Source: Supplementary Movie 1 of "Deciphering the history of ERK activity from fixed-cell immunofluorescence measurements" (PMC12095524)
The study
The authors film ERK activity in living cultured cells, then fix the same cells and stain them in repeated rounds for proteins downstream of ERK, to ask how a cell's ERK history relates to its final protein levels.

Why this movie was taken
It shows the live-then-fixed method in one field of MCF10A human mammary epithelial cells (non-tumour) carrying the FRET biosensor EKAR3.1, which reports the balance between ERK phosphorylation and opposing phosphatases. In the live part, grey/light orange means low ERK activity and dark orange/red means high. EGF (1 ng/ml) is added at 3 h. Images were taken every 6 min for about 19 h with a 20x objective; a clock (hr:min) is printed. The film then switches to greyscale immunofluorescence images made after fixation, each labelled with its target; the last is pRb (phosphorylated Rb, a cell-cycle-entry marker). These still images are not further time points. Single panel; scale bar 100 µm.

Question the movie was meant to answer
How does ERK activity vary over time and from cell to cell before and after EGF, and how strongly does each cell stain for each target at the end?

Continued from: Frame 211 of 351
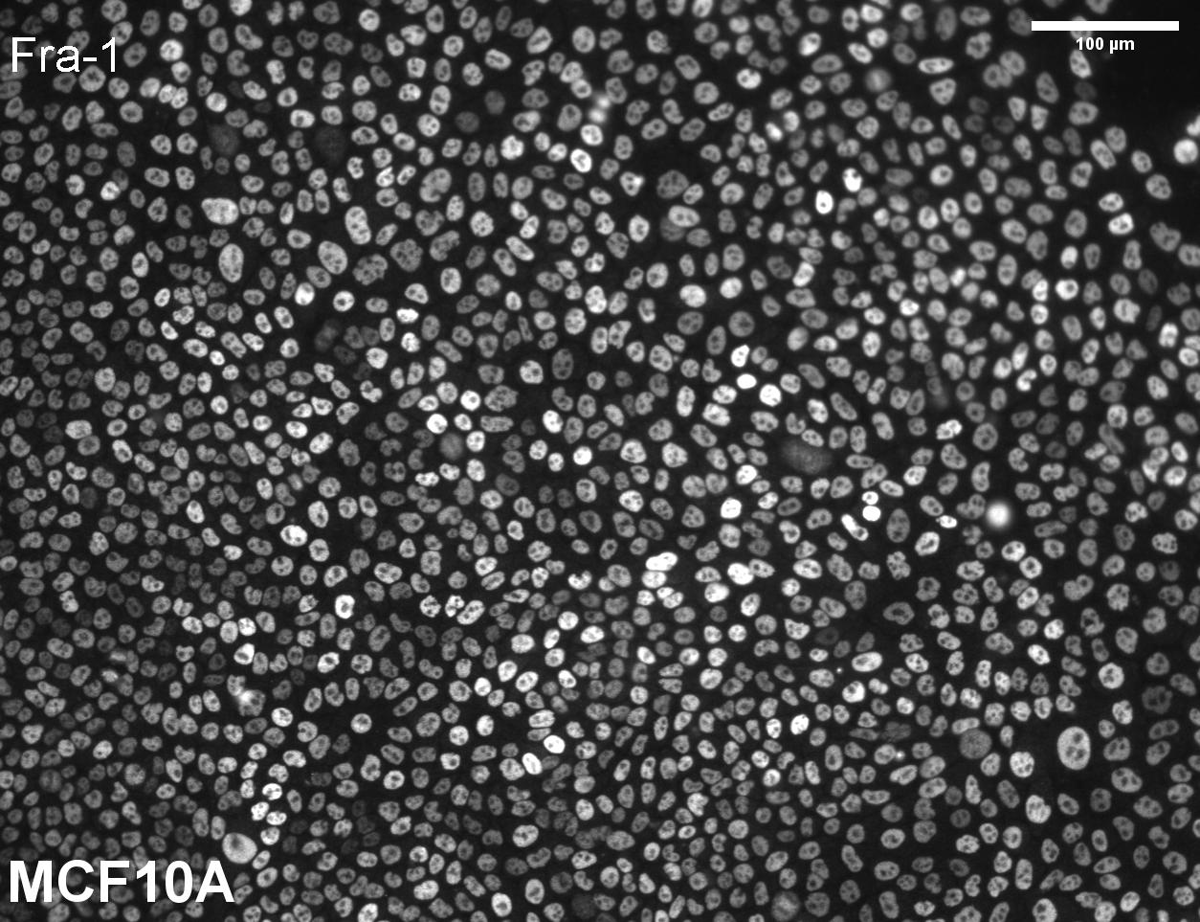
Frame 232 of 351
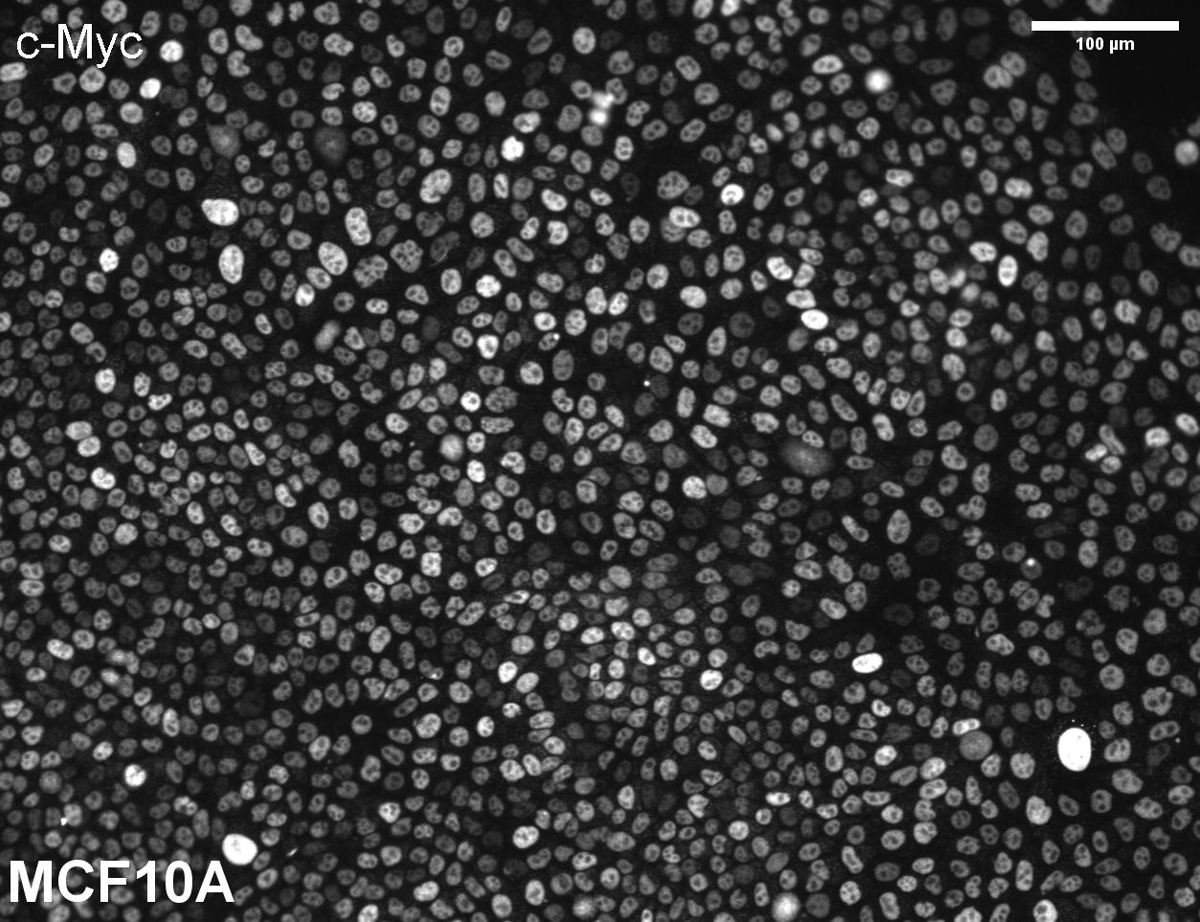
These same fixed cells now show c-Myc, a growth-promoting transcription factor whose gene is induced through ERK and other pathways. ERK phosphorylation at Ser62 can stabilise it, but in other work it usually turns over within about half an hour, so it should remember less than Fra-1. The matched cells agree: c-Myc relates best to ERK activity in the last hour (rank correlation about 0.3) and less to earlier hours, the reverse of Fra-1.

c-Myc is nuclear and excludes nucleoli, with many intermediate cells and some nearly negative ones. It does not simply copy Fra-1: several of the strongest Fra-1 nuclei just below centre have little c-Myc, as if they kept Fra-1 after ERK fell, though separate promoter control fits too. In the lower middle, where pERK was bright, c-Myc is only average, within a hazy cytoplasm that may include residual earlier stain, so pERK at fixation is a poor guide to c-Myc.

A few unusually large nuclei, probably polyploid, stain very strongly for c-Myc although their Fra-1 is not always high. The large diffuse bodies lack nucleoli here as well, which modestly favours mitosis.

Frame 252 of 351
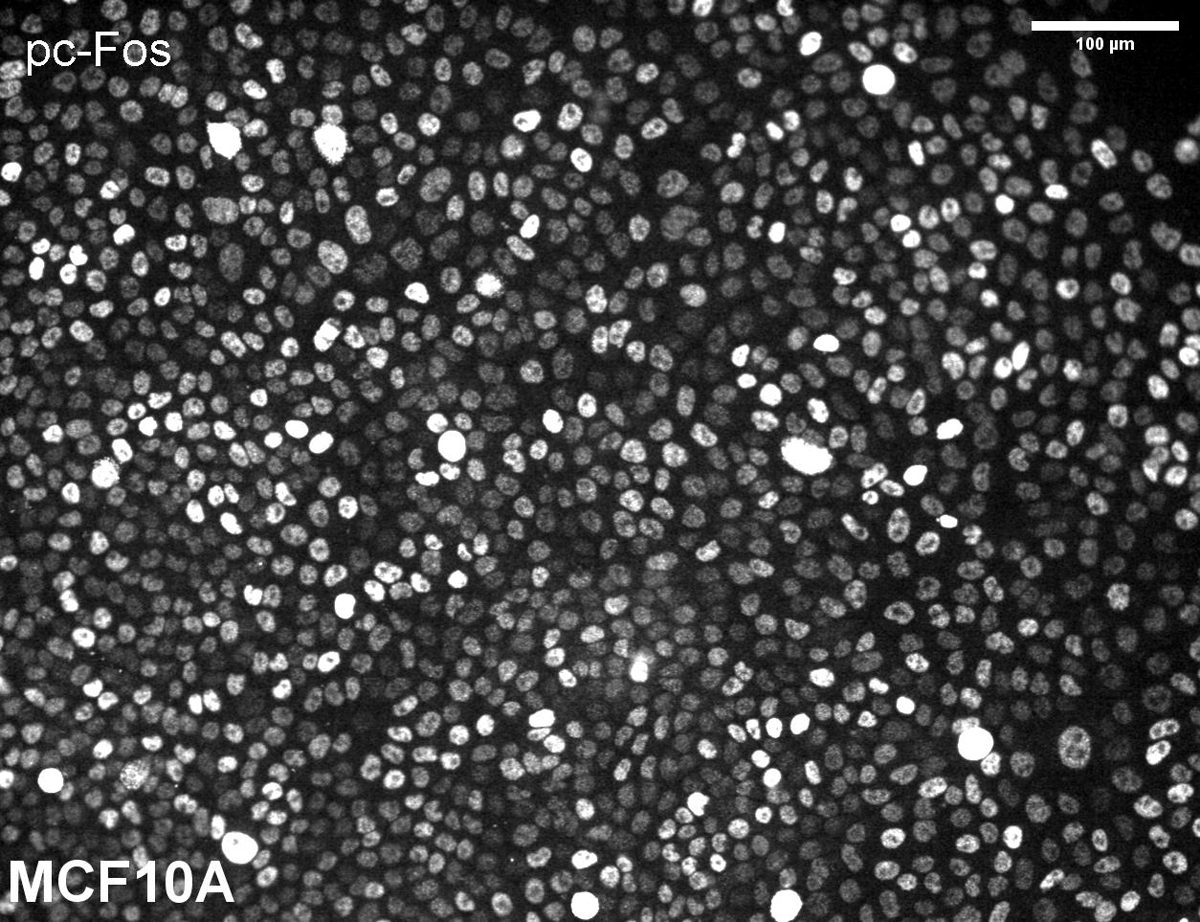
The same fixed cells now show phosphorylated c-Fos, a narrower readout of ERK: the cell must induce this immediate-early protein, and ERK and RSK must then phosphorylate it, which in other work stabilises it while ERK stays active. Most nuclei are dim or intermediate, while scattered small nuclei, including several on the crowded left, stain very strongly, so crowding does not exclude this output. Phospho-c-Fos relates only modestly to ERK activity in the last hour (rank correlation about 0.3) and less to earlier hours, so much of its cell-to-cell spread has another source.

The pERK-bright group in the lower middle is moderate here, somewhat above the typical cell but without the extremes seen elsewhere, so high pERK does not by itself give maximal phospho-c-Fos. Several very large nuclei rich in c-Myc also have only modest phospho-c-Fos, so size alone does not raise every target.

The large diffuse bodies that were dim for c-Myc now stain intensely across the whole cell. This strengthens the mitotic reading, because mitotic kinases may phosphorylate c-Fos or similar epitopes once the envelope opens; their brightness is therefore not reliable evidence of ERK. Some closely paired bright nuclei may be newborn sisters retaining that phosphorylation.

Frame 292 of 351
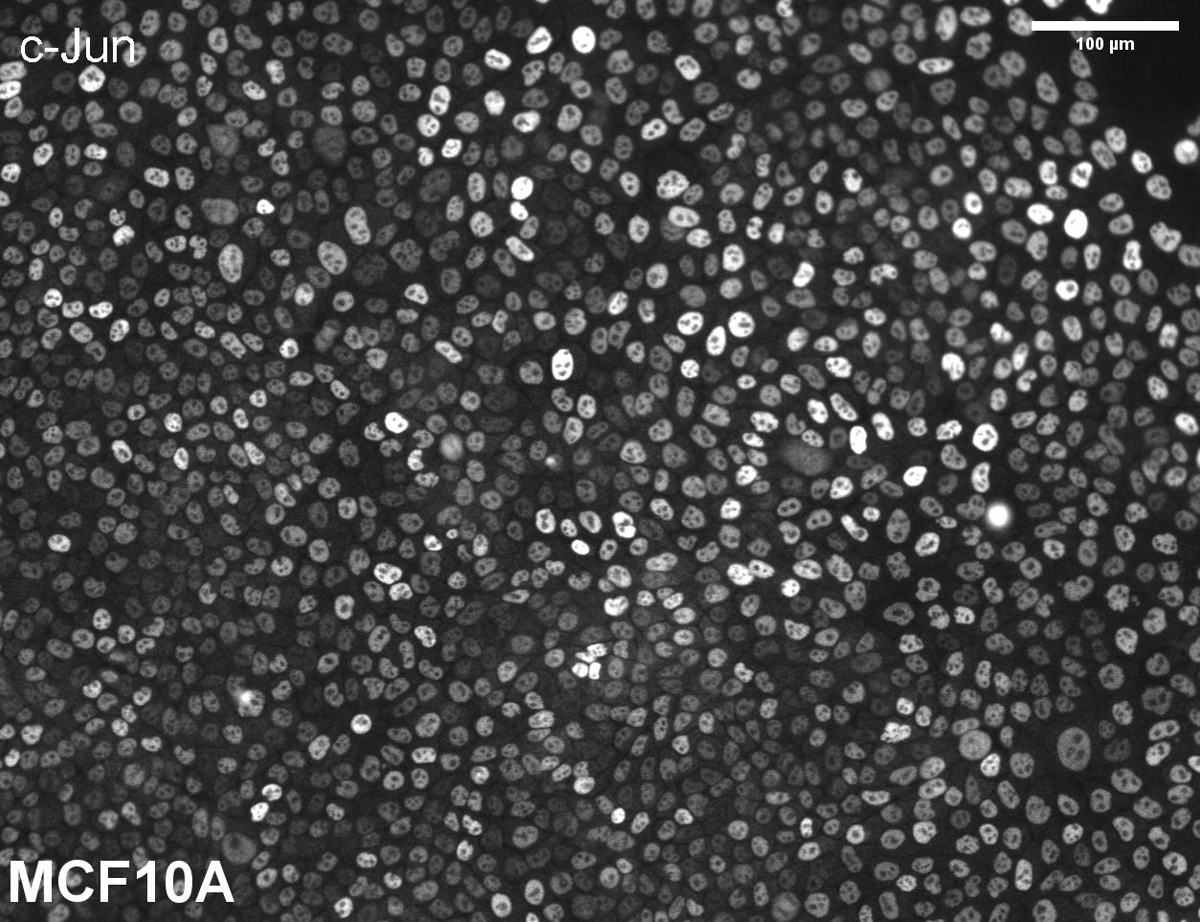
These fixed cells show that the AP-1 partners c-Fos and c-Jun are controlled separately. Total c-Fos is weak in most nuclei and strong in scattered ones, as expected of a short-lived early-gene product. Nucleus by nucleus it closely follows phospho-c-Fos (rank correlation about 0.85), so that stain largely reflects c-Fos abundance, unless antibody carried over between rounds adds to the match.

c-Jun is instead present in nearly every nucleus, graded and excluded from nucleoli. It is generally stronger right of centre and toward the empty corner than on the crowded left, a regional trend like that of Fra-1, but the two agree poorly in individual cells. c-Jun also hardly follows ERK history (rank correlation 0.2 or less at any time) and relates more to nuclear size and looser packing. JNK or adhesion signals in spread cells could therefore set it more than ERK does. Some c-Fos-rich cells on the left have only modest c-Jun.

Most of the large diffuse bodies are weak for both proteins, supporting mitotic phosphorylation or antibody cross-reaction; one lower-left body remains c-Fos-bright. The lower-middle cytoplasmic haze recurs with c-Fos, so background may affect that region.

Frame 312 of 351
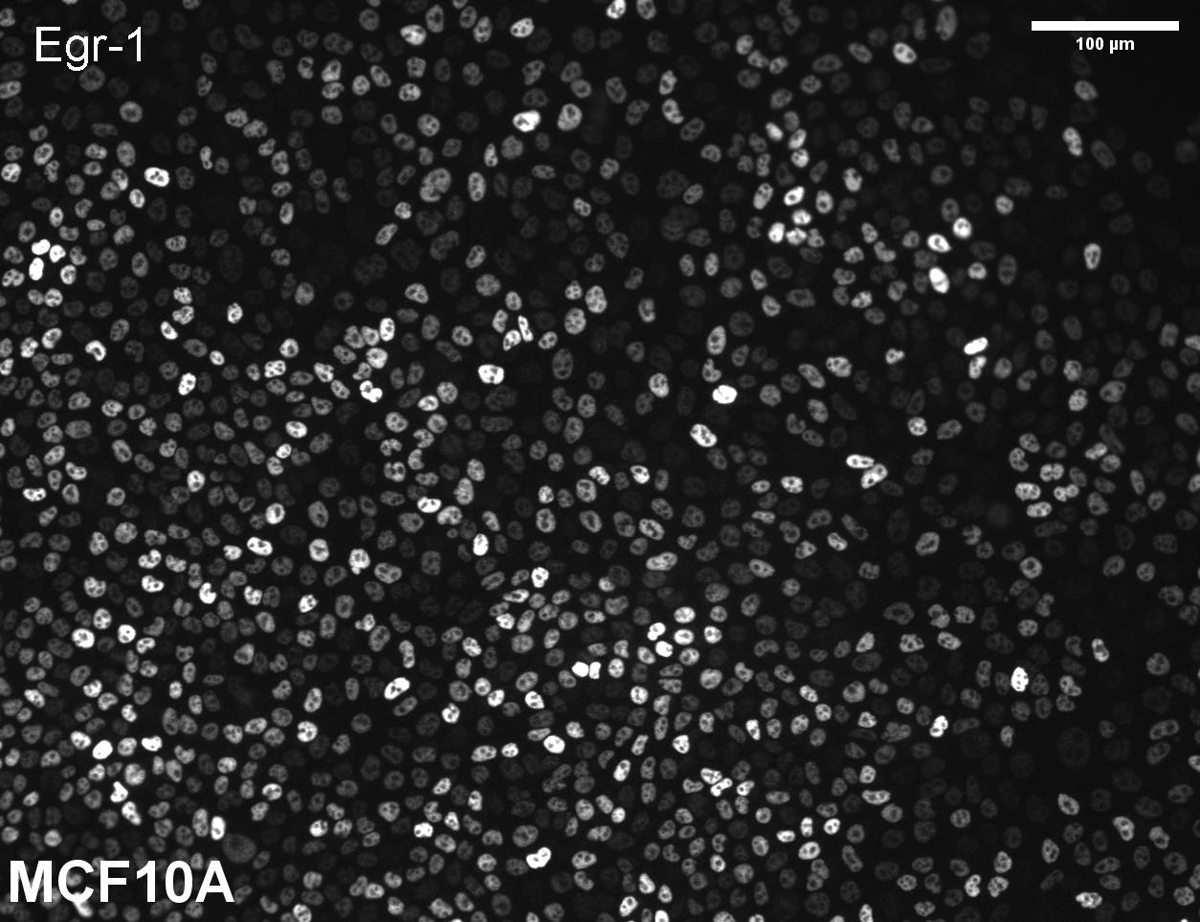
These same cells now show Egr-1, an immediate-early transcription factor induced through ERK-activated Elk-1/SRF. Here it marks a recent ERK switch-on, not high ERK as such. Cells that were low for hours and ended high rank among the strongest for Egr-1, while cells high throughout are mostly dim. Egr-1 is highest in cells whose ERK came on about 40–70 min before fixation and lowest in those on for about 6 h or more. The gene or protein thus adapts while ERK stays active, probably by feedback repression and rapid turnover. In PC12 cells too, pulses of ERK drive Egr-1 more efficiently than c-Fos (PMC3587639).

Egr-1 is nuclear and spares nucleoli, with strong nuclei beside nearly empty ones. Its regional trend opposes that of c-Jun: the crowded left and lower middle are richer in Egr-1, whereas many c-Jun-bright nuclei toward the right and the empty corner have little.

Compact Egr-1-positive groups stand out among dim cells at upper right and near the right edge, as recent shared switch-on could leave, though one image cannot show relay. The lower-middle group is moderately Egr-1-rich, so its bright pERK was probably not just background. Several very large nuclei are almost negative, so size does not raise Egr-1 as it seemed to raise c-Myc.

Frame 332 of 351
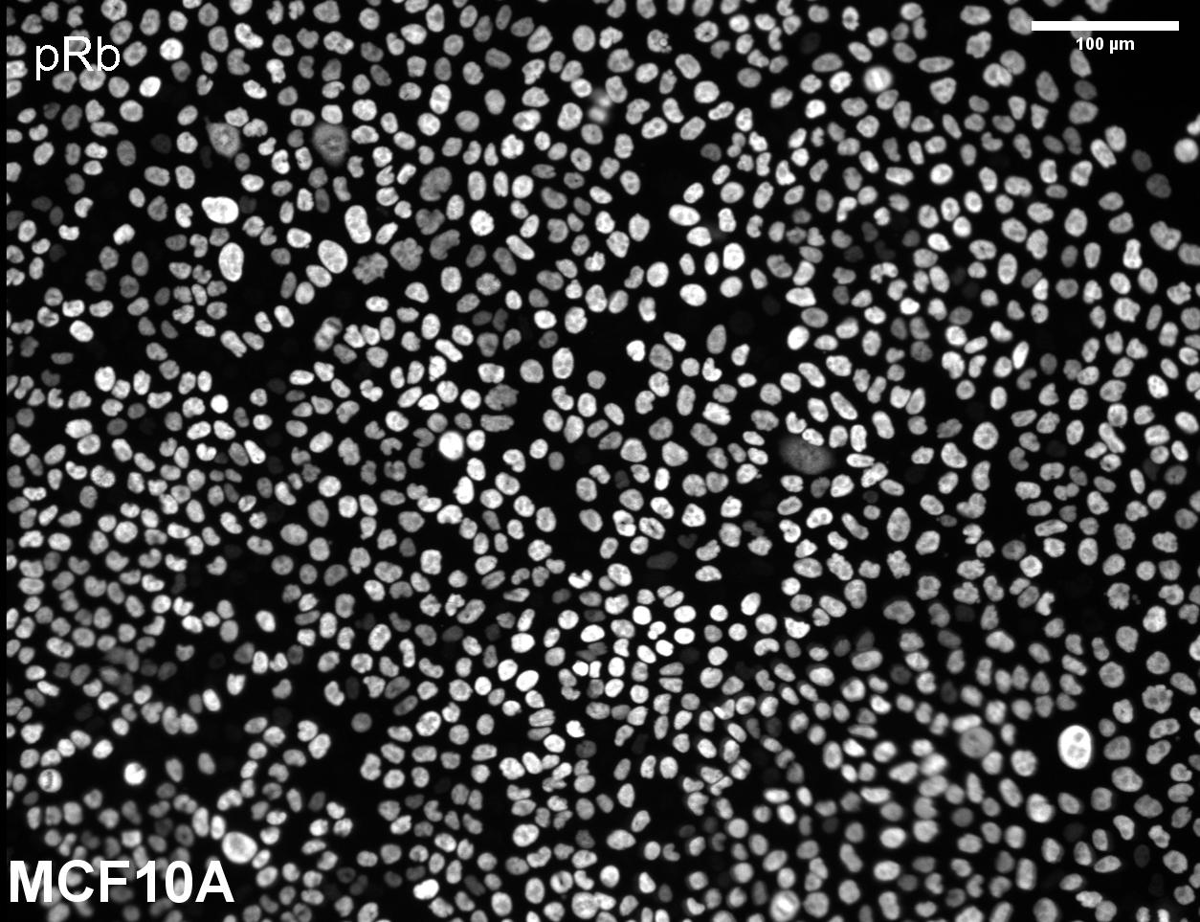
Most of these cells have committed, or nearly committed, to the cell cycle: pRb is strong in most nuclei on the crowded left, at centre and at right, while about one in eight is nearly negative. Cyclin D-CDK4/6, which ERK supports, and then CDK2 phosphorylate Rb and release E2F. CDK2 feedback can hold that state after ERK falls, so irregular ERK pulses could converge on a nearly two-state output; pRb is indeed only weakly related to the preceding 8 h of ERK activity (rank correlation about 0.24).

The cells therefore lose Egr-1's sharp regional contrast. The lower-middle group rich in pERK and Egr-1 is pRb-bright, but so are many Egr-1-dim cells toward the right. Several very large, Egr-1-poor nuclei also have high pRb, whereas large lobed ones are intermediate. Low-pRb nuclei are smaller, by about 30% in area, and tend to lie together. Among divisions followed, cells born 1.5–3 h earlier are low more often (4 of 13) than those born over 9 h earlier (3 of 38), so many are probably newborn G1 cells; others may be quiescent, perhaps restrained by p21.

A few rounded bright cells crossed by a band resemble metaphase, when Rb normally remains phosphorylated. Because cells were already dividing soon after EGF, pRb cannot show that this dose triggered entry.

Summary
EGF activates EGFR, then Ras–RAF–MEK–ERK, while internalised receptors, feedback and phosphatases probably restrain the pathway. EKAR3.1 reports the kinase–phosphatase balance. From 00:00 to 03:00 most cells were low or intermediate, with about 4% high and the high cells changing over time. After EGF, about two-thirds were high by 03:12–03:24; the response eased from about 03:36 to a minimum near 06:54 (about 35% high), then stayed desynchronised, partly re-synchronising only at 18:00–18:18. Reporter-bearing nuclei rose from about 600 to 1,000 as divisions continued. Swollen mitotic cells usually read high, probably through CDK1, then gave low-reading daughters.

Fixed cells then showed patchy pERK, graded Fra-1 and c-Jun, and variable c-Myc, phospho-c-Fos, c-Fos and Egr-1. pRb was strong in most cells, with about one in eight nearly negative, more often the recently born.

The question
The movie answers the first half clearly: ERK varies between neighbours before EGF (frames 1–31), rises broadly and partly adapts (31–72), then pulses irregularly (72–190). It also allows a good answer to the second half, because live and stained nuclei line up and can be matched. pERK (from 191) follows the last EKAR reading (rank correlation about 0.4). Fra-1 (211) follows the previous 8 h (about 0.46). c-Myc (232) and phospho-c-Fos (252) relate modestly to the last hour (about 0.3); c-Fos closely follows phospho-c-Fos, and c-Jun (both by 292) hardly follows ERK. Egr-1 (312) marks recent switch-on. pRb (332) is nearly two-state and only weakly tied to ERK history. Staining strengths cannot be compared between antibodies, more than a quarter of nuclei lack visible reporter, and activity was read from the displayed image, so these values are approximate.

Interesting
1. Egr-1 and Fra-1 read opposite features of the same ERK history. Cells on for 40–70 min have most Egr-1; cells on for 6 h or more have least Egr-1 but most Fra-1. Feedback repression and fast turnover of Egr-1, against slow accumulation of Fra-1, could explain this. Confidence is fairly high for the pattern, lower for the cause. Test with timed optogenetic ERK pulses and steps, and block protein decay.

2. Daughters regain ERK signalling after a characteristic delay, a median of about 42 min in about 100 divisions, with sisters mostly within 12 min of each other; a minority wait hours. Mitotic phosphatases, then receptor return, could set the delay. I am fairly confident of the timing, unsure of the cause, since CDK1 also acts on the sensor. Use a CDK1-insensitive reporter, then stain EGFR and DUSPs.

3. Groups sometimes change together, as in one cluster at 12:54–14:24 and again at 17:06–18:24, but beyond close pairs, many of them sisters, neighbours mostly change no more alike than chance, except weakly at 14:24–15:36 and in the late rise. Ligand relay, shared feedback timing or a disturbance at 18:06 could explain that rise; confidence in relay is low. Test with ADAM17 inhibition or EGFR-ligand blockade and undisturbed controls.

